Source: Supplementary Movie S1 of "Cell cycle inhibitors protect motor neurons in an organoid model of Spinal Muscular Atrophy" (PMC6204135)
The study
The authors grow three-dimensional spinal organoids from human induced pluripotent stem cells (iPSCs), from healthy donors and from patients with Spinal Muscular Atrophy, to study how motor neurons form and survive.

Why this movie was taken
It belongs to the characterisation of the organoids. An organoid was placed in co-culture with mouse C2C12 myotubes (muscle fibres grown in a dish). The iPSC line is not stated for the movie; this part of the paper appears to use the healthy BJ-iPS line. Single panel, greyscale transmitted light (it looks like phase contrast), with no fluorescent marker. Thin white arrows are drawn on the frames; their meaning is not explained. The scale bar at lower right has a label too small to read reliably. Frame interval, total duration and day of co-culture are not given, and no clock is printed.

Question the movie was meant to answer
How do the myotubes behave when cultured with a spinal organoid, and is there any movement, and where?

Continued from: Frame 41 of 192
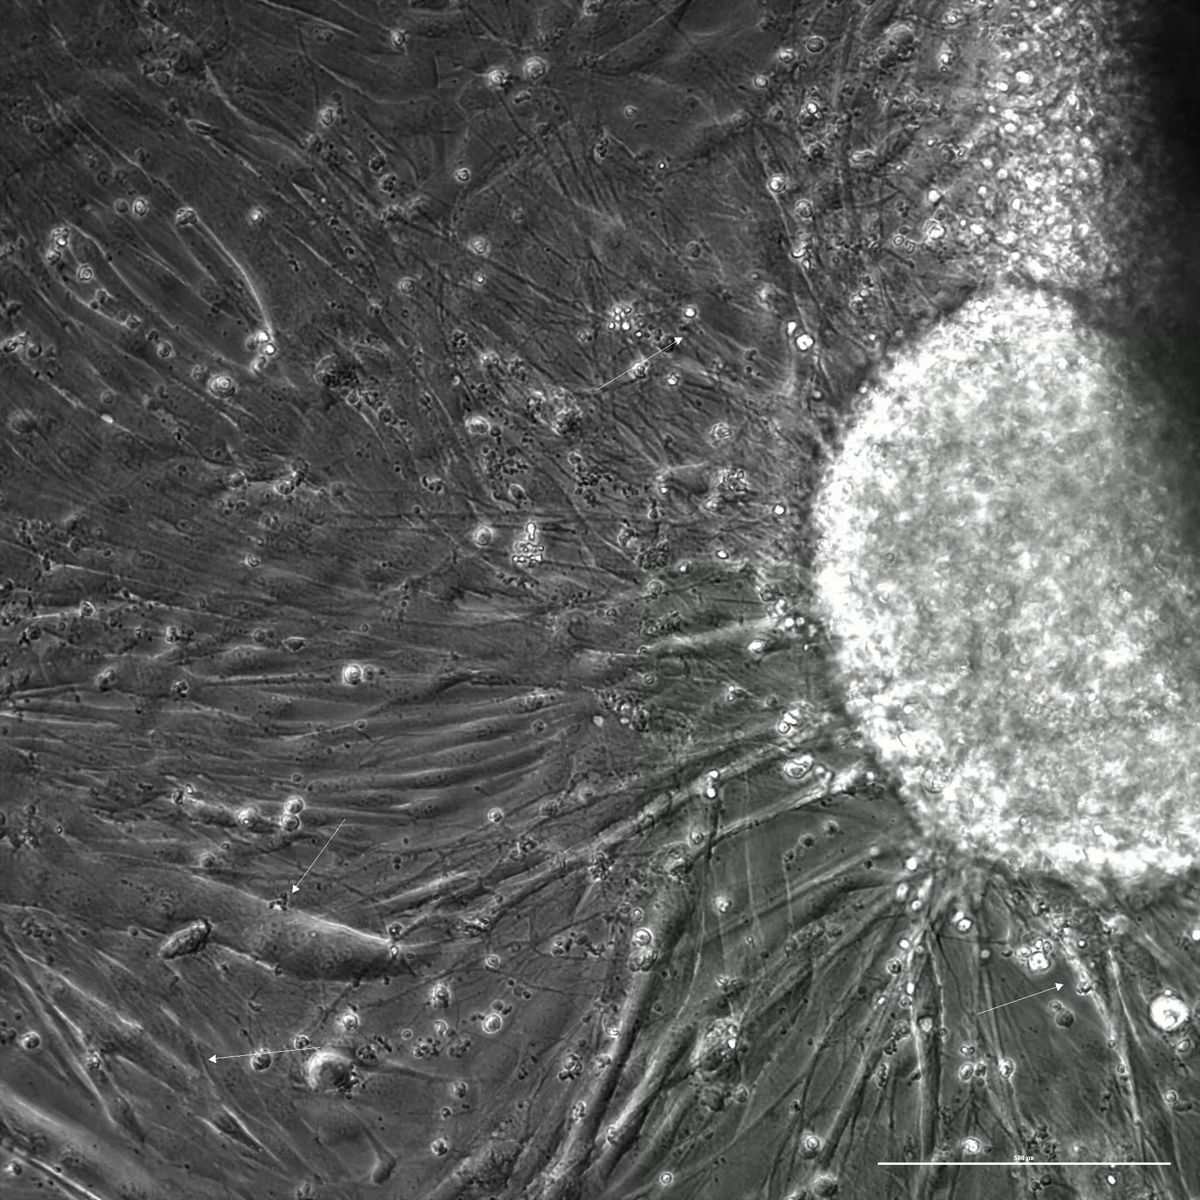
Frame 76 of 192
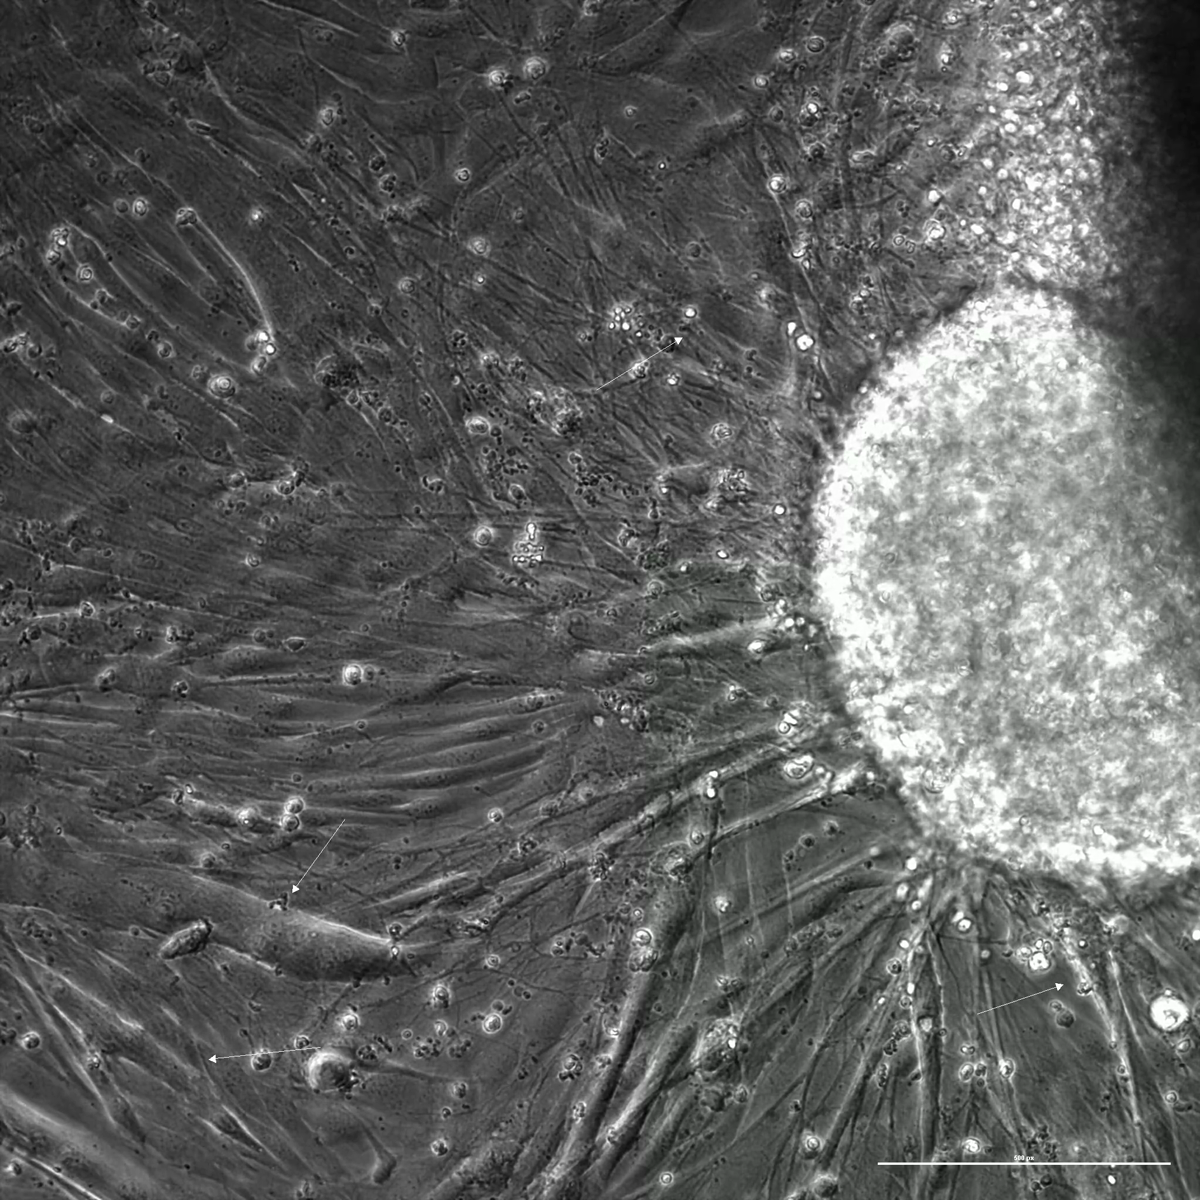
All the active fibres are between twitches at frame 76, after four more rounds at each site since frame 41. The strands by the organoid's upper flank jump near frames 47, 56, 65 and 73; the broad distant myotube's lower border and the slender fibres near it pull near 42, 53, 64 and 73; the strand in the lower fan pulls near 50, 58, 68 and 75. Each pull recovers within a few frames to the same resting position.

The adhesions and surrounding matrix are therefore springing back elastically, and nothing detaches. In other C2C12 cultures on ordinary dishes, spontaneous contraction often peels myotubes off after a week or so [PMC6555731]. The broad myotube region clearly has working contractile machinery, although its upper edge barely moves, so the shortening may sit in a thinner fibre along its lower border. The flank and distant sites meet at frame 73 but are frames apart in the other rounds, which argues against a single signal triggering every beat. Motor neuron drive remains untested.

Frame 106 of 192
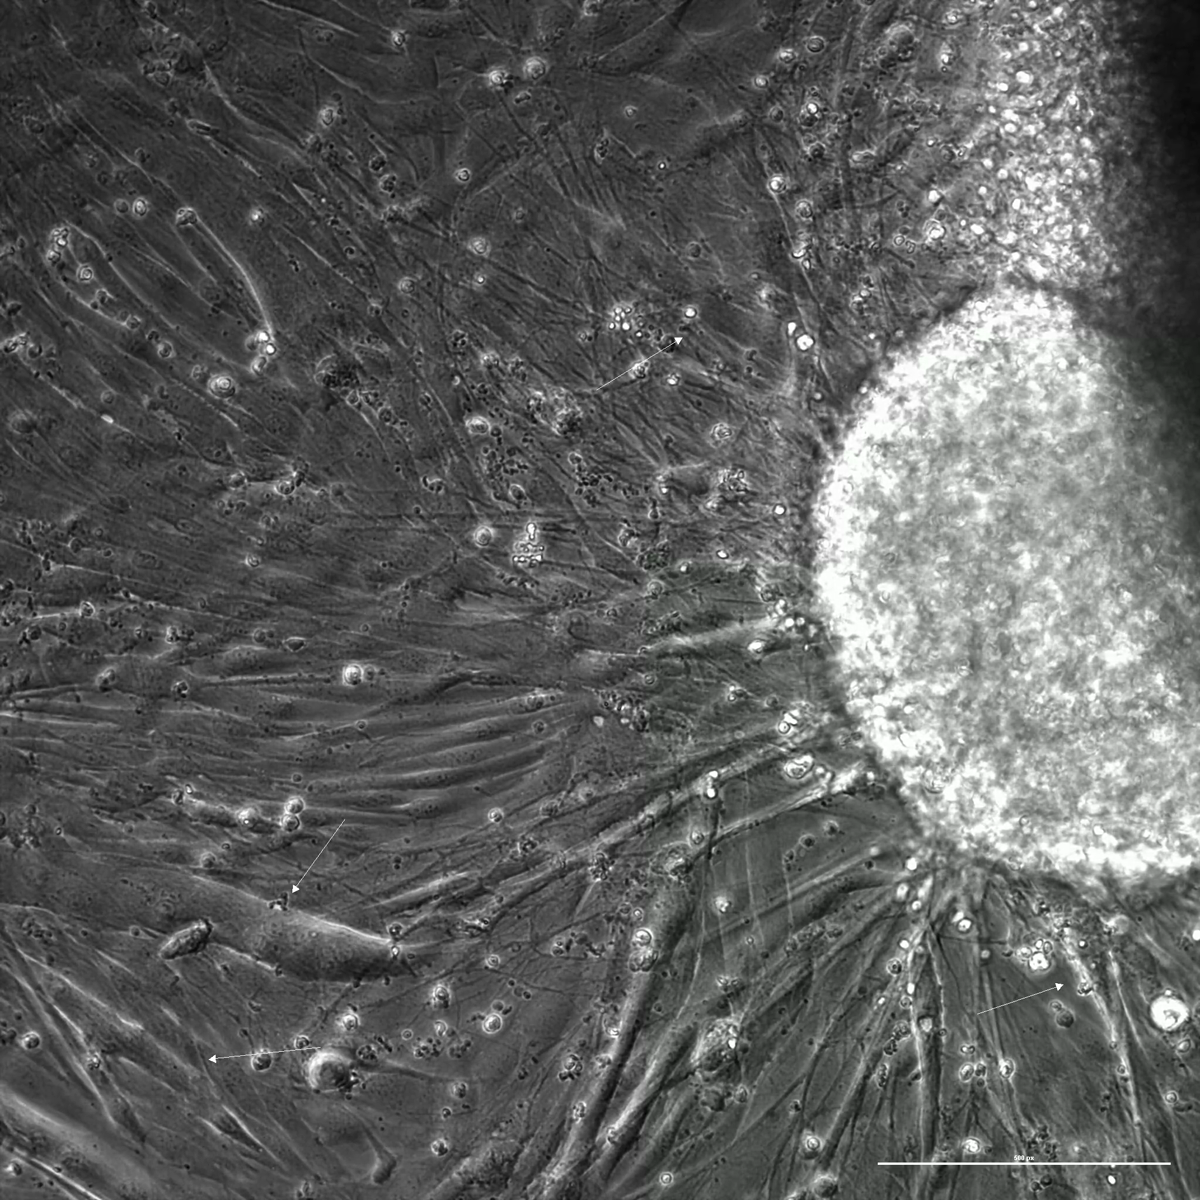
The fibres are relaxed at frame 106, again between beats. Since frame 76 the strands by the organoid's upper flank have jumped near frames 82, 92 and 102, the broad distant myotube's lower border and the slender fibres near it have pulled near 84 and 95, and the strand in the lower fan near 84, 93 and 103. Each site returns to where it sat at frame 76, with no lasting contracture, slippage or detachment.

The pulls at the flank last one to three frames, while the distant fibres take two or three frames to shorten and then relax with a short tail. Longer pulls could reflect a bigger calcium load, slower reuptake or a softer anchorage. The loose and crawling-type cells have not migrated and no strand has visibly lengthened. Unfused myoblasts and growing neurites usually change position over tens of minutes, so the recording probably spans a shorter time, which suits twitches repeating over seconds better than cell migration. Whether motor neurons set these rhythms remains untested.

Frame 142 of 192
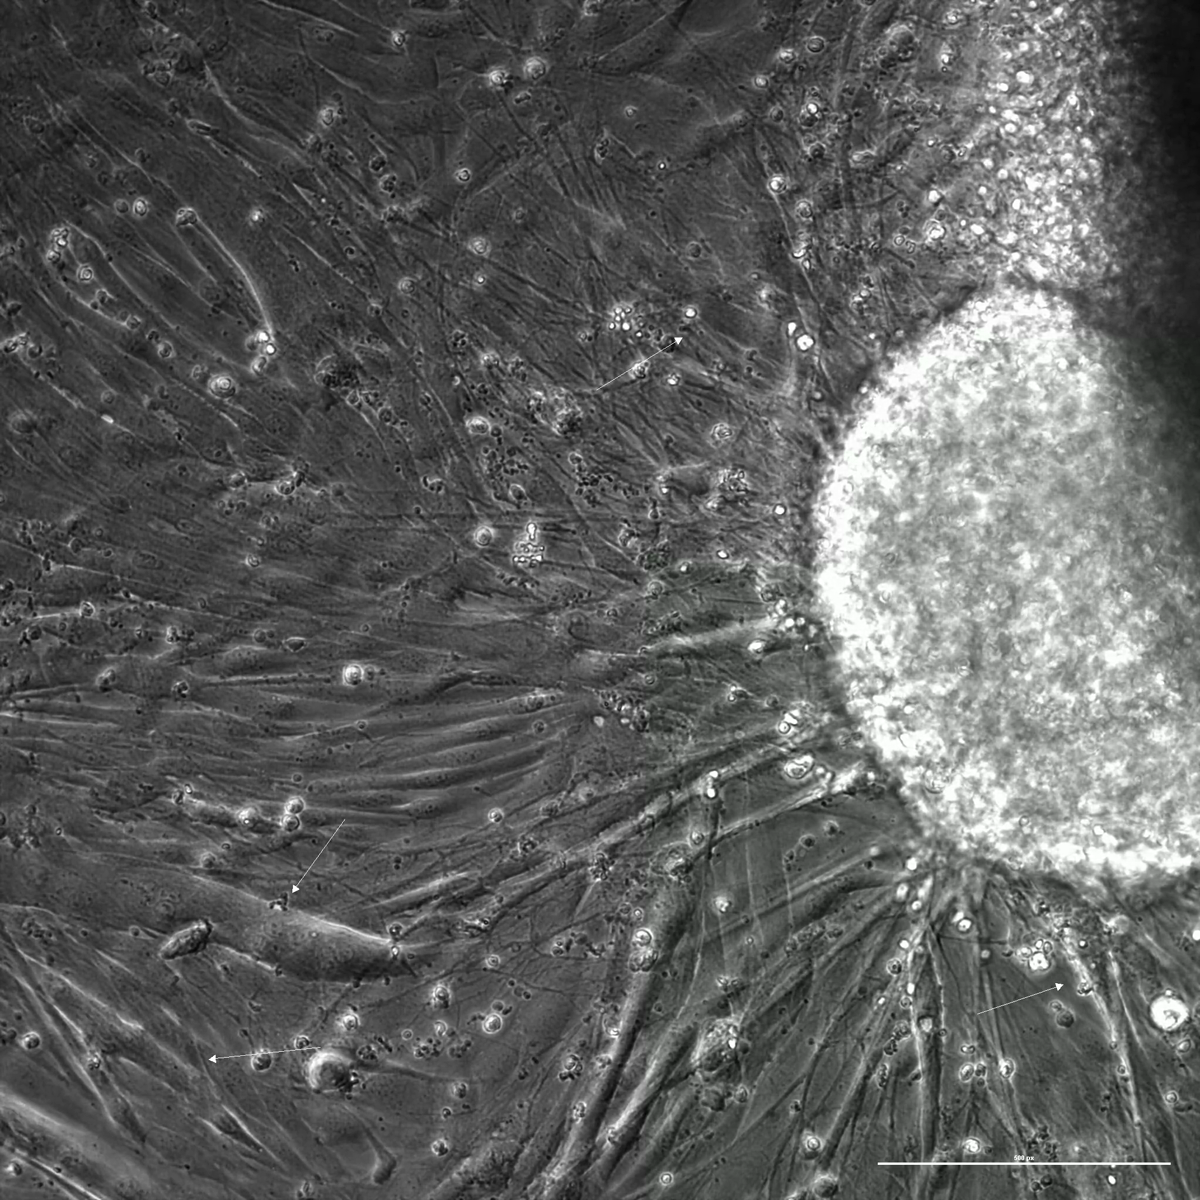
A further fibre moves just before this frame. A broad fibre at the edge of the layer, beyond the slender fibres, shifts abruptly at frame 141 and is still displaced at 142, after showing no earlier beat. It may be contracting rarely, or being pulled by something outside the view.

The three rhythmic sites have kept twitching since frame 106. The strands by the organoid's upper flank jump near frames 110, 118, 128 and 138, the distant myotube border and slender fibres near 107, 115, 126 and 139, and the strand in the lower fan near 110, 119, 128 and 138. At 138–139 all three pull almost together. The flank and lower-fan sites, which have similar intervals, now beat within a frame of each other four times running. A shared input from the organoid could do this, but so could two independent rhythms drifting through the same phase, as their lag had been narrowing beforehand.

All three sites have relaxed by frame 142, and no strand has torn or slipped, so each beat still recovers fully.

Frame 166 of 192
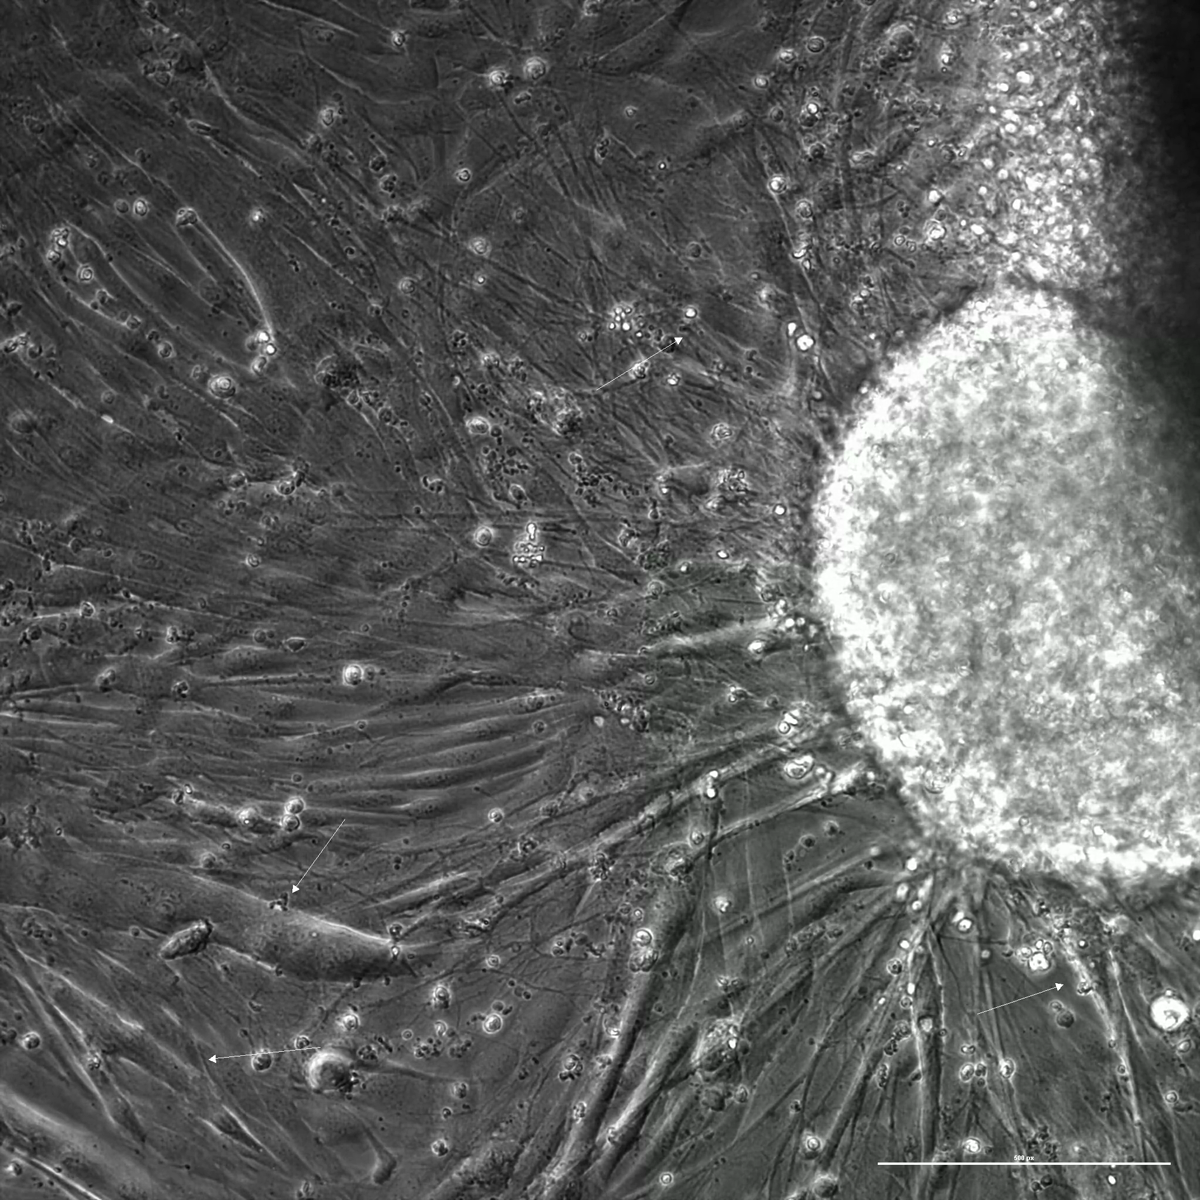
The strand in the lower fan is mid-twitch at frame 166, while the flank strands and the distant myotube have relaxed. The fibre at the layer's edge, displaced at frames 142 and 143, is essentially back by 144.

The rhythm changes for a few beats. The strands by the organoid's upper flank jump at frame 147, give a weak beat at 152, then a full one at 159. The distant myotube border and slender fibres pull at 148 and again at 153–154, then near 163–164. The lower-fan strand gives a weak beat at 147, full ones at 151 and 156, and now this one. Intervals of only four or five frames therefore appear at all three sites at once. A common burst from the organoid's neurons could cause that, with the weak beats falling before the fibres had recovered. Equally, a few frames may be missing from the recording here, because the pulls at 147 and 148 end unusually abruptly.

Resting positions are the same as before, so calcium is probably still cleared fully between beats.

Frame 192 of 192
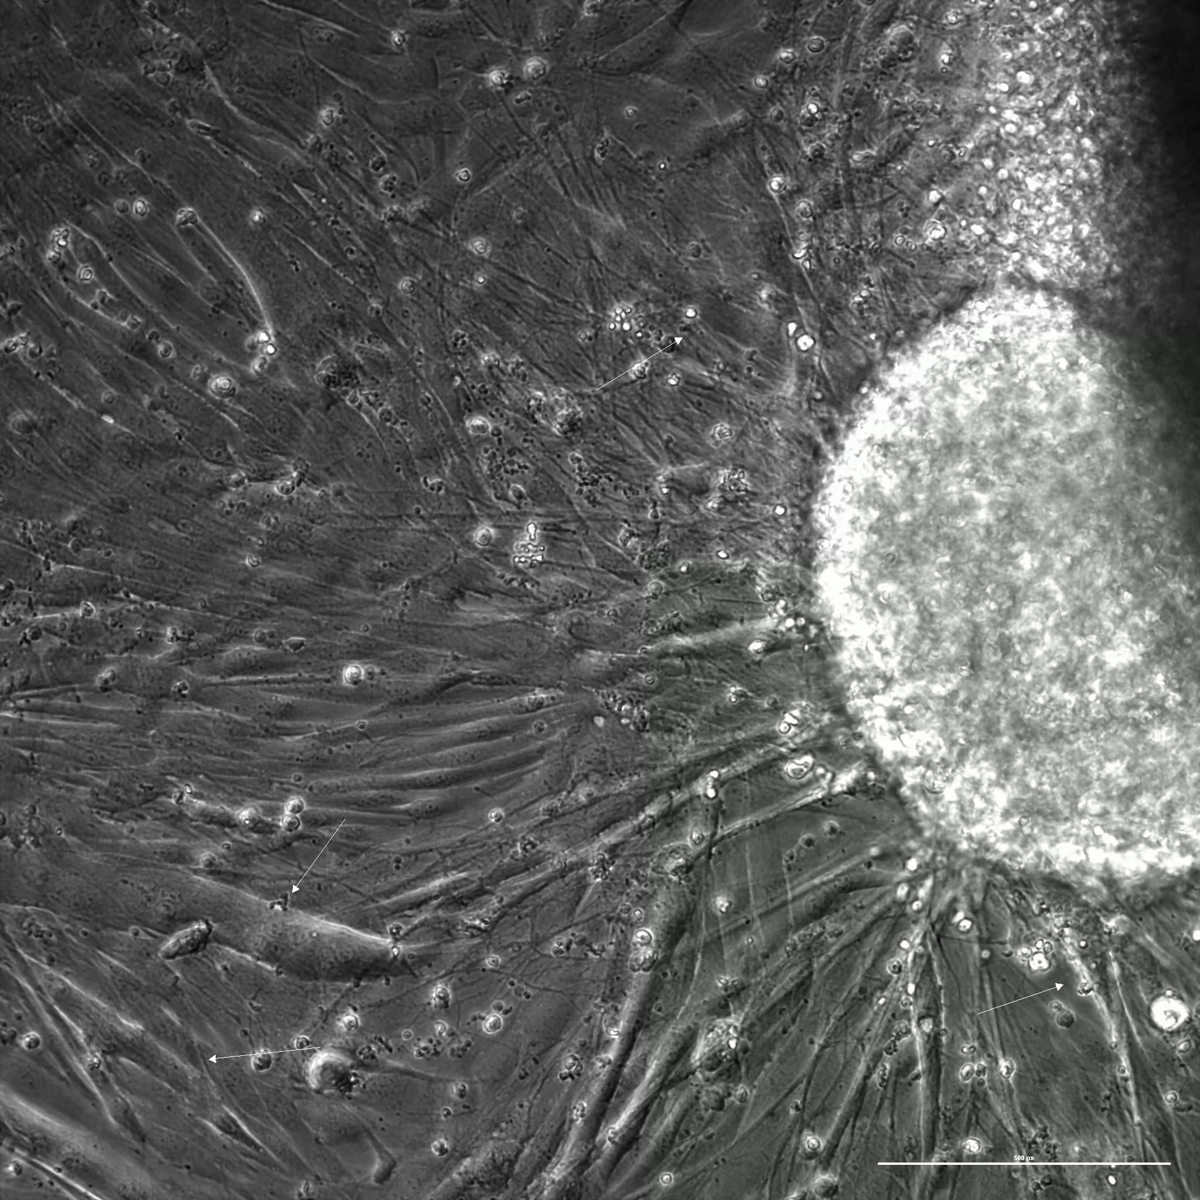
The co-culture ends with its fibres relaxed between beats, not quiescent. Since frame 166 the strands by the organoid's upper flank have jumped near frames 169, 178, weakly at 183, and at 187; the distant myotube's lower border and the slender fibres near it near 175, 182 and 188; the strand in the lower fan at 175 and faintly at 181. All have settled by frame 192. As around frame 150, intervals shorten across the sites near 182, from either a shared drive or missing frames.

The layer stays attached and free of lasting contracture, so each twitch relaxes fully as calcium is probably pumped back into the sarcoplasmic reticulum. The four arrows fit the moving places: the flank strands, the broad myotube, the slender fibres and the lower-fan strand. Most of the other fibres, including the rest of the fan and the long parallel bundles, do not visibly beat.

Whether motor neurons drive this muscle remains open, and would need receptor blockade or a muscle-only control.

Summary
The muscle around the spinal organoid twitches repeatedly throughout the movie, at three main sites that together account for all four arrows. By the organoid's upper flank, strands pull their adherent cells by about a tenth of a cell width some 22 times between frames 2 and 187, typically every nine frames. Far from the organoid, the lower border and blunt end of the broad myotube and the slender parallel fibres near it pull in step, about every eleven frames, from frame 1 to frame 188. One strand in the lower fan beats about every nine frames. Each pull lasts about one to three frames and recovers fully.

This fits myotubes shortening as calcium frees actin for myosin, then relaxing as calcium is probably pumped back and the surroundings recoil. Intervening muscle stays still and the sites keep different times, so neither stage jolts nor an encoding cycle explains it. The organoid's near side is tugged slightly with each flank twitch. The architecture is the same at the start and end, with no lasting contracture or visible detachment.

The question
Answered for movement and place, not for cause. Myotubes contract weakly and recurrently both beside the organoid and far from it, while most other fibres, including the long parallel bundles and the rest of the fan, show no clear beat. A broad fibre at the layer's edge shifts once, at frames 141–143. Without the frame interval, no rate in seconds is available. Nothing here separates nerve drive from spontaneous twitching: C2C12 myotubes rarely contract robustly on their own in conventional culture [PMC4650824], but can do so when kept long enough [PMC6555731].

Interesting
The flank, distant and lower-fan sites do not beat together more often than chance would give, so there is probably no single pacemaker for the layer. Separate motor neurons, or separate self-pacing myotubes, would both fit. Confidence is high for the separate rhythms, low for their source. In human sensorimotor organoids, curare and botulinum toxin blocked spontaneous contractions [PMC8346474]; the same drugs here, with a muscle-only culture, would decide it.

The broad myotube and the slender fibres share one rhythm. They may be fused, electrically coupled, served by one axon, or one may drag the other. Calcium imaging of both, and staining for receptor clusters and presynaptic terminals, would separate these.

Around frames 147–153 and again near 182, intervals shorten at all three sites. This could be a shared burst of motor neuron firing, or a few frames missing from the file, since some pulls there end abruptly. Confidence is low; a time-stamped recording would settle it.

